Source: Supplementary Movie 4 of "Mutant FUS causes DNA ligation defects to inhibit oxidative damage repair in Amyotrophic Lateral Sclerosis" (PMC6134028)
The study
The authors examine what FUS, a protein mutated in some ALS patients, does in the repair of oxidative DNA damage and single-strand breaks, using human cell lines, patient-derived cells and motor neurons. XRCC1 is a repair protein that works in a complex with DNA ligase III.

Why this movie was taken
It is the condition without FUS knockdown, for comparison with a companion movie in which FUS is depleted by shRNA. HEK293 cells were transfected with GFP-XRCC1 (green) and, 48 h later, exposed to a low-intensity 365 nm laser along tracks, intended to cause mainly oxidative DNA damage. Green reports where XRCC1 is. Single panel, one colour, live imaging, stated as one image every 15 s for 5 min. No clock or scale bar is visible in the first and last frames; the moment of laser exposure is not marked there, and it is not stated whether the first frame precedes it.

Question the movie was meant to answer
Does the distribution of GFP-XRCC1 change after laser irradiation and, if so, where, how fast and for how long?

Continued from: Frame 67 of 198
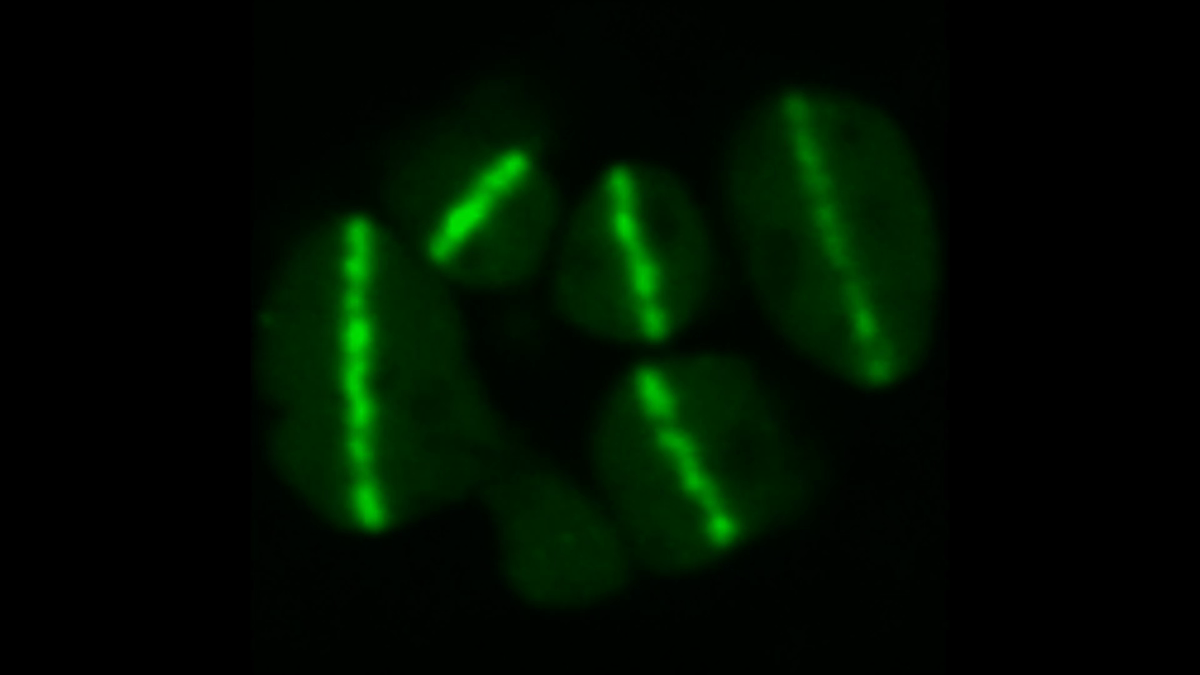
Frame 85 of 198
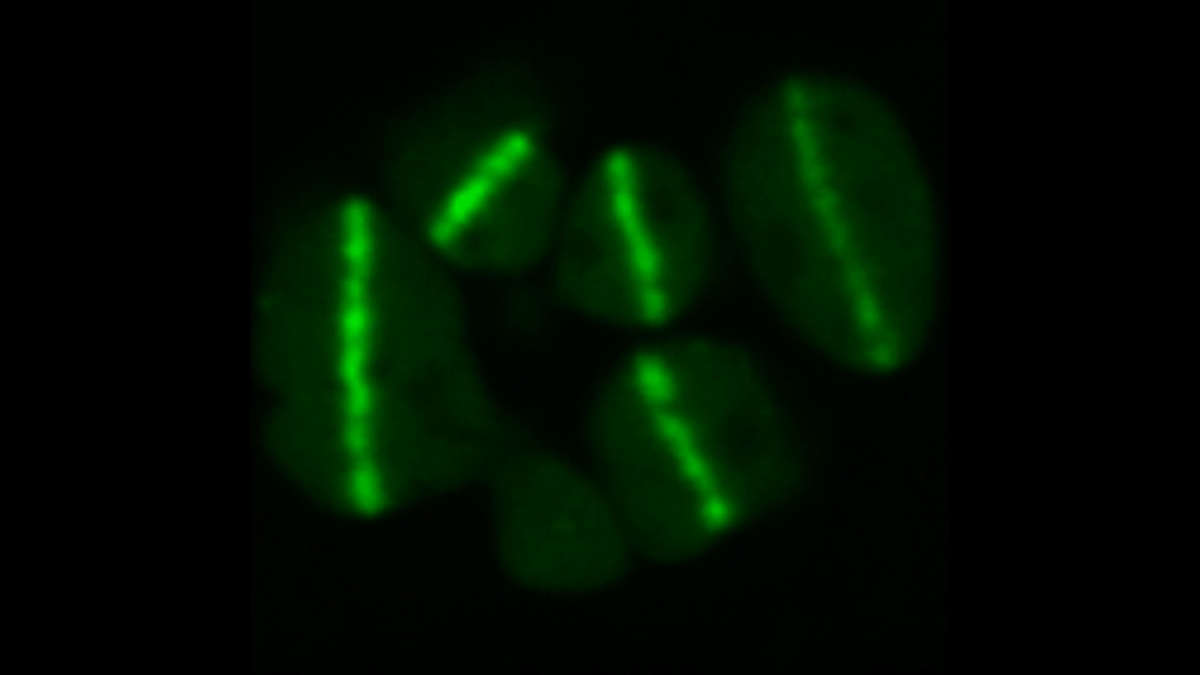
Net release of XRCC1 is now visible in the late-loading nuclei too. The brightest segment of the upper-left stripe, which had held until now, shrinks and dims slightly over about three image intervals (45 s as stated), and the end nearest the large left nucleus loses about a tenth. That track therefore becomes less even, not more. The middle and lower-right stripes lose about 6% of their peak and the large left one about 3%. The small nucleus stays as bright, so bleaching alone is unlikely. Binding sites are probably disappearing even where XRCC1 was densest, as poly(ADP-ribose) is trimmed and nicks are processed. Display saturation may have hidden earlier loss from the brightest segment.

The rightmost stripe settles after a small further loss, at about two thirds of its peak, and its nucleoplasm has stopped brightening. Binding and release may have come into balance there, with a residual set of long-lived sites. Refilling has levelled off in the other nuclei as well.

The break in the lower-right track is clear again in the same place, supporting focus as the cause of its apparent bridging. Every track still holds XRCC1, and most are now about 15% broader than at their peak. The large left and middle tracks have spread enough to offset much of their fall in peak, so little XRCC1 may have left them.

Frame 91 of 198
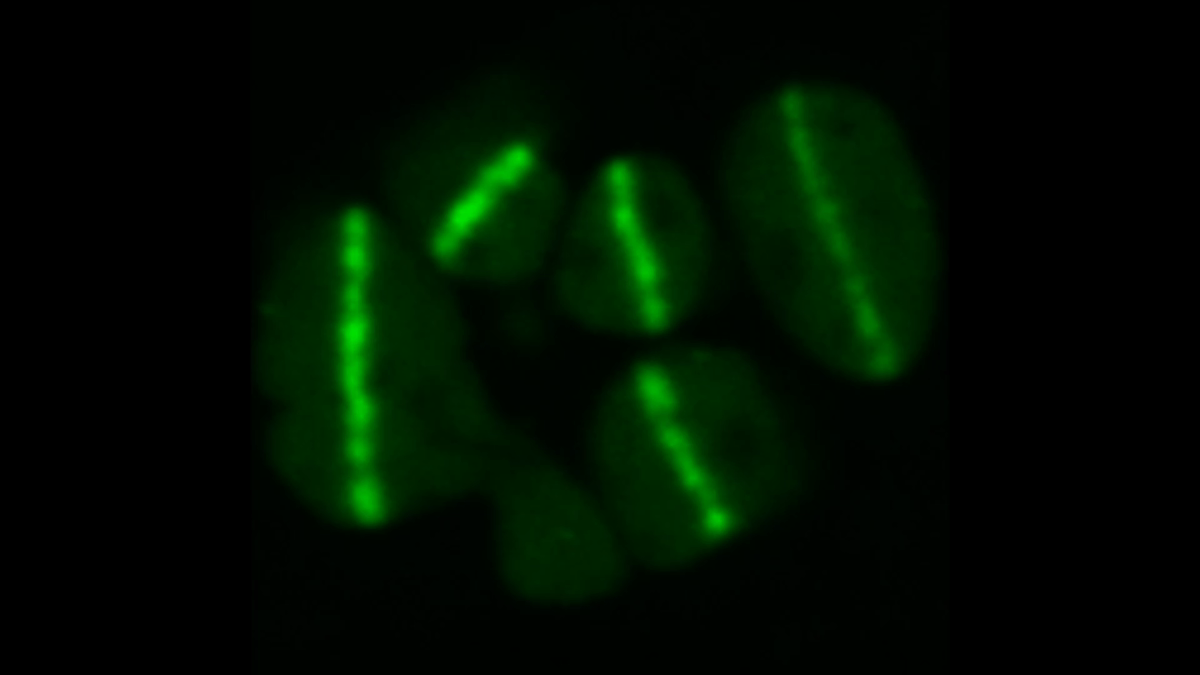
XRCC1 changes little over this single image step. Binding and release are nearly balanced on all tracks, with a loss of only 1-2% at most. The rightmost stripe holds at about two thirds of its peak, and its nucleoplasm and the small nucleus stay about as bright, so the residual binding sites there are barely being lost now. The large left and lower-right stripes hold nearly the same strength, and the middle one flickers slightly upward.

In the upper-left nucleus, the brightest segment persists in the same place, while the end nearest the large left nucleus stays weaker. The damage or chromatin there still seems to retain XRCC1 unevenly.

About 3.5 min after the stripes appeared, if the stated interval holds, all five tracks remain occupied. In other work on laser tracks, XRCC1 is held for 10-30 min, after its poly(ADP-ribose) has gone (PMC3784821), so unsealed nicks as well as leftover polymer could be holding it here, though neither is labelled. The whole field drifts again, so the sharper faint focus in the small nucleus is not evidence of new repair.

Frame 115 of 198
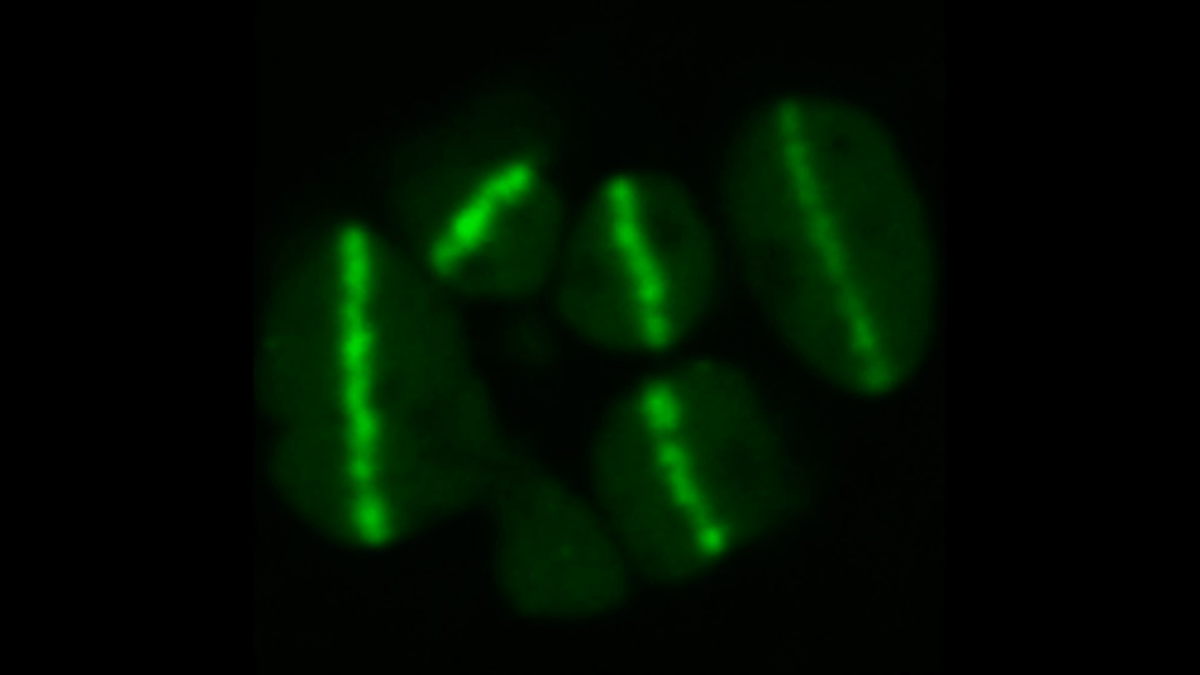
XRCC1 is leaving the damaged chromatin slowly and unevenly. Over about four image steps, the lower-right stripe loses about a tenth of its peak, mostly from its upper segment, and the middle stripe about 6%, most clearly in its second fifth and lower half. The upper-left track loses another tenth or so at the end nearest the large left nucleus while its brightest segment persists, if smaller. The rightmost stripe is faint but steady, which fits a residual population in balance. The small nucleus stays about as bright, so bleaching alone explains this poorly. Remaining poly(ADP-ribose) or unsealed nicks probably still retain XRCC1 in patches.

The lower-right track begins to turn, becoming about 5° steeper, and in the last step the outer half of the upper-left stripe becomes visibly bent. This probably reflects local chromatin or nuclear movement, or a shift in the focal plane. In the upper-left nucleus the bend does not itself show XRCC1 spreading.

My elapsed times are uncertain: images change every six movie frames, giving 33 images, too many for 5 min at 15 s, so the interval or duration must differ from that stated.

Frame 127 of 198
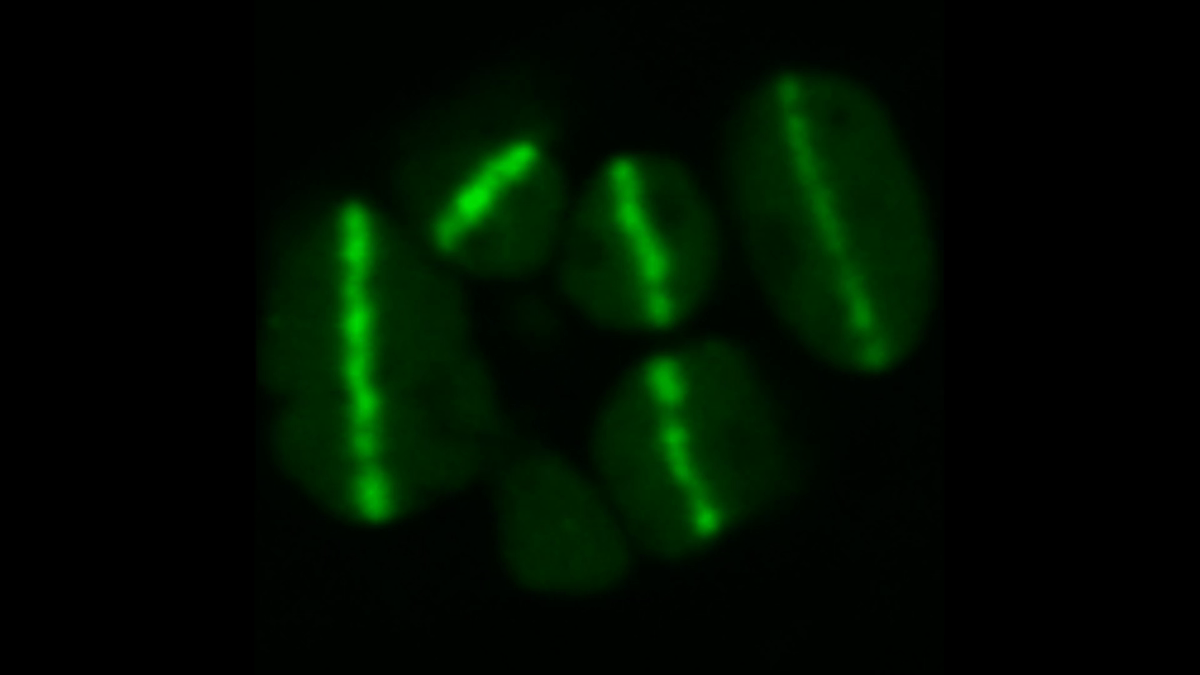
XRCC1 stays bound to the damaged chromatin, with no clear net release over these two image steps. All five stripes hold their strength within about 3%, apart from some thinning in the lower half of the lower-right one and a slow decline at the end of the upper-left track nearest the large left nucleus. The nucleoplasm stays level, partly refilled but still well below its brightness before damage. Residual poly(ADP-ribose) or unsealed nicks probably still retain exchanging XRCC1, being lost too slowly to stand out over so short an interval.

The tracks also move slightly within their nuclei, beyond the shared drift. The bend in the upper-left stripe has largely straightened, so it was reversible and not a lasting rearrangement of damaged chromatin. Meanwhile the lower-right stripe becomes another 5° steeper and more curved as its two ends shift in opposite directions. XRCC1 is probably riding on chromatin as these living nuclei turn or deform slightly, although a focus shift through a tilted track could look similar. No stripe broadens appreciably in this interval.

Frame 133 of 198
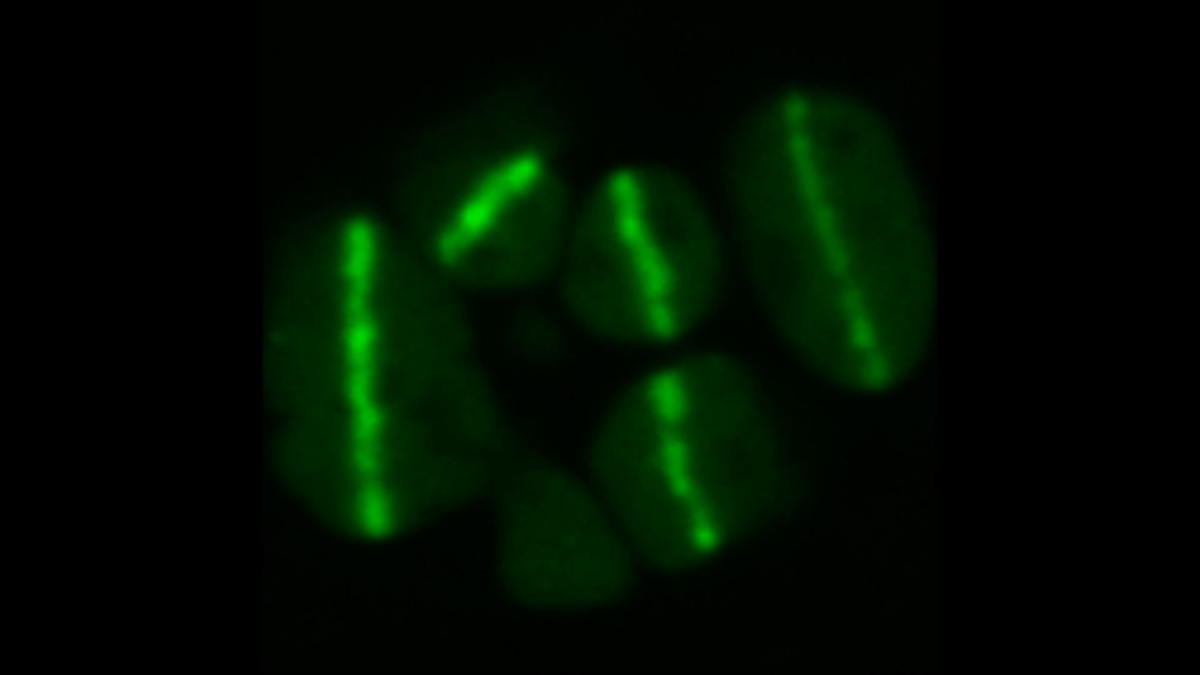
XRCC1 stays bound along all five tracks over this single image step, with no net release that can be separated from a slight loss of focus. The brightest segment of the upper-left stripe looks a little smaller and dimmer, and the large left and lower-right stripes lose about 3% of their peak. The faint focus in the small nucleus blurs out at the same time, so defocus could explain much of this. The rightmost and middle stripes hold nearly the same strength, and the nucleoplasm stays level.

The tracks now move almost entirely with the shared drift. The lower-right stripe keeps the steeper course it took on in the last interval, so that small turn or deformation of the nucleus has not reversed. XRCC1 is probably still exchanging on residual poly(ADP-ribose) or unsealed nicks, whose loss is too slow to show in one step. The tracks stay a fifth or so broader than at their peak in the large left, middle and lower-right nuclei, but sharply set off from the nucleoplasm, so the bound XRCC1 remains local to the damaged chromatin.

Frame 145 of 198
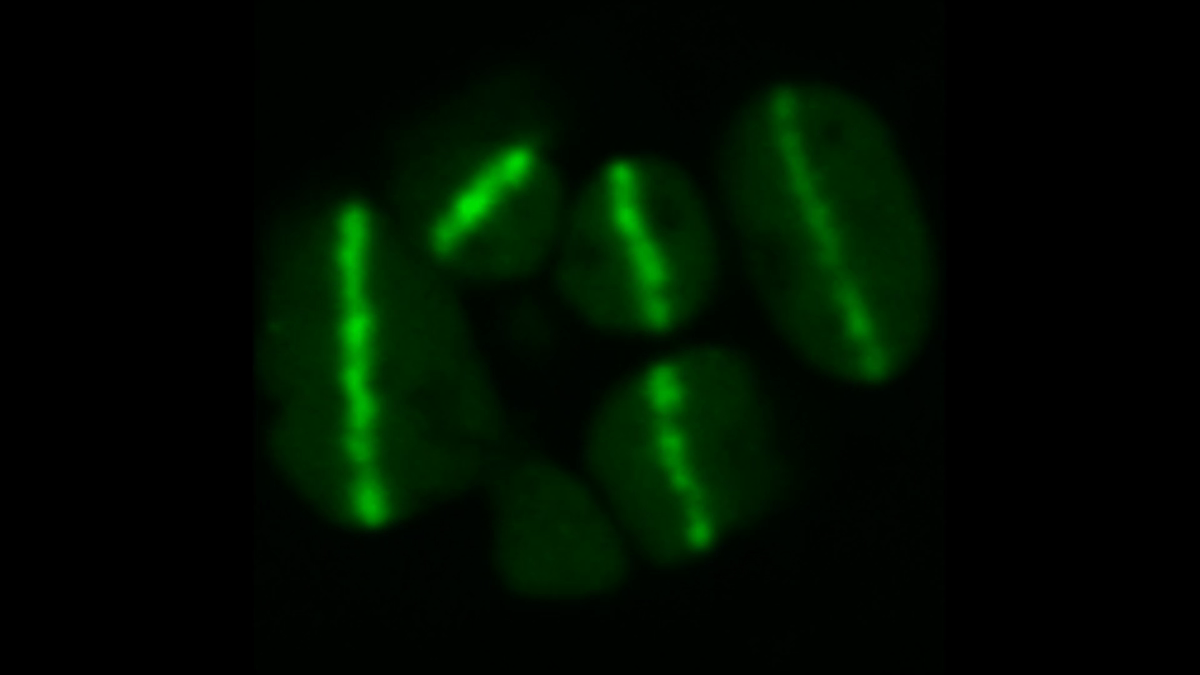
XRCC1 stays bound along all five tracks over these two image steps. The rightmost, large left and middle stripes hold their strength to within about 1%, and the upper-left track keeps its brightest segment. The lower-right stripe loses about a tenth of its peak, mainly at its lower end. That could be local clearance of binding sites, but the loss is comparable to the focus flicker: the faint focus in the small nucleus reappears and then blurs out again, so its blurring at frame 133 was not disassembly.

Small dark patches in the rightmost and middle nuclei, probably nucleoli, remain low in XRCC1, as expected if the unbound pool keeps its normal distribution outside the tracks. That pool stays level.

Most loading took one to three steps, yet binding has now outlasted it by about twenty. Probably a residual set of poly(ADP-ribose) chains or unsealed nicks is being cleared slowly, with XRCC1 still exchanging on it.

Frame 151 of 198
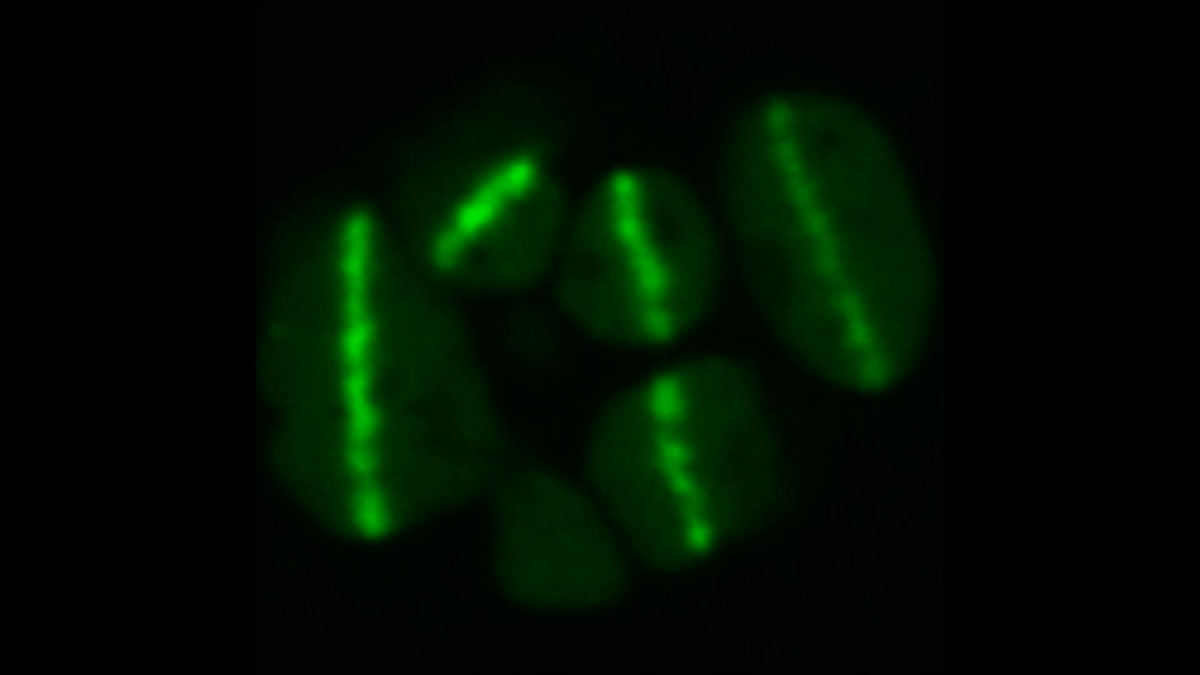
XRCC1 holds on all five tracks over this single image step, with binding and release nearly balanced. The lower end of the lower-right stripe regains the signal it had lost at frame 145, so that loss was mostly focus and not clearance. In the upper-left nucleus, the stripe dims slightly at the end nearest the large left nucleus while its brightest segment and opposite end hold. The step is small enough for a slight tilt or focus shift to explain it, but it continues a long decline: this end has lost over a third of its brightness since the peak. Binding sites are probably clearing sooner there.

The large left, middle and rightmost stripes keep nearly the same strength, and the nucleoplasm stays level. The lower-right stripe looks a little more beaded, with its break in the same place, so this is probably a focus difference revealing the existing uneven binding, not new clustering. All nuclei drift together. XRCC1 therefore remains local to damaged chromatin, probably exchanging on residual poly(ADP-ribose) or unsealed nicks that are lost too slowly to show in one step.

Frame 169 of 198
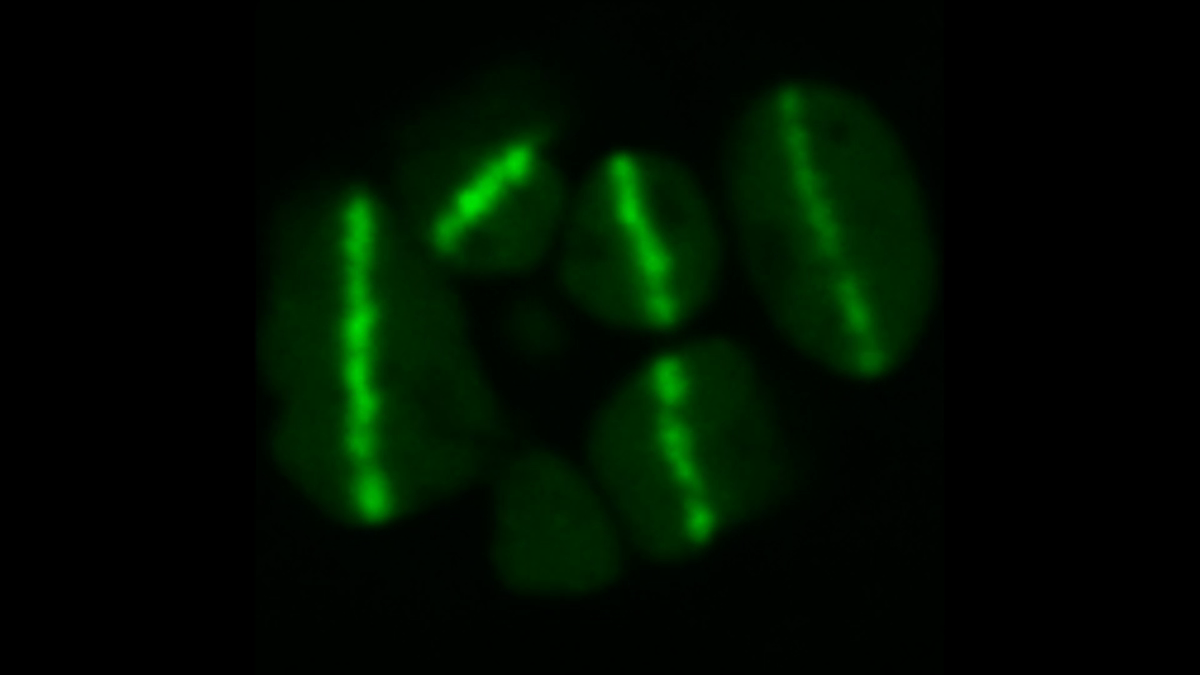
XRCC1 stays on all five tracks over these three image steps, with binding and release close to balance and no net loss. The rightmost stripe remains faint but steady, the large left one holds, and the middle and lower-right stripes even appear somewhat brighter, which is more likely a focus change than new recruitment. The remaining binding sites, probably residual poly(ADP-ribose) or unsealed nicks, are therefore long-lived. The nucleoplasm and the small nucleus keep about the same signal.

In the upper-left nucleus, the end of the stripe nearest the large left nucleus brightens slightly, so its last small dip was probably tilt or focus, though that end stays far weaker than at its peak. At the opposite end a faint tail of the track begins to show beyond the rim of the nucleus. The focal plane does seem to have shifted: the large left nucleus's edge focus fades while a dim, blurred body between the nuclei, slowly gaining for some time, becomes clearer. The tail is thus probably a part of the track at another depth coming into view. The middle stripe also straightens a little, from that shift or slight chromatin movement, and no stripe broadens further.

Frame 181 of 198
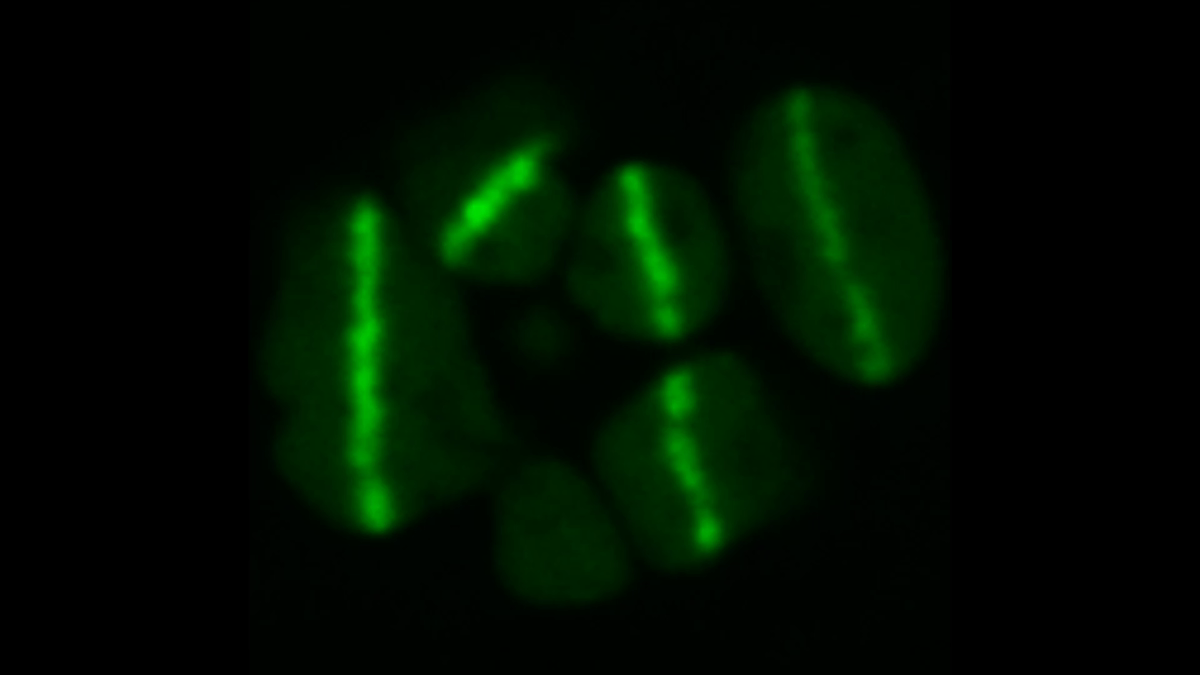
XRCC1 stays close to the balance seen at frame 169. The rightmost stripe holds steady, and the upper-left, large left and middle stripes change by only 1-2% of their peak, less than the earlier focus flicker. The lower-right stripe loses about 6%, mostly from its upper segment, which may be local loss of binding sites or focus. The small nucleus and the nucleoplasm beside the tracks keep nearly the same signal.

The clearest change is in the upper-left nucleus, where the tail at the outer end of the track grows longer and brighter beyond the nuclear rim. XRCC1 is unlikely to be spreading along undamaged chromatin there alone. The nucleus is probably tilting or deforming, or the focal plane is moving, so that a deeper part of the irradiated track comes into view. The blurred body between the nuclei also goes on becoming clearer, which fits a shift in depth.

The break in the lower-right track persists, and the uneven pattern along the tracks is largely preserved.

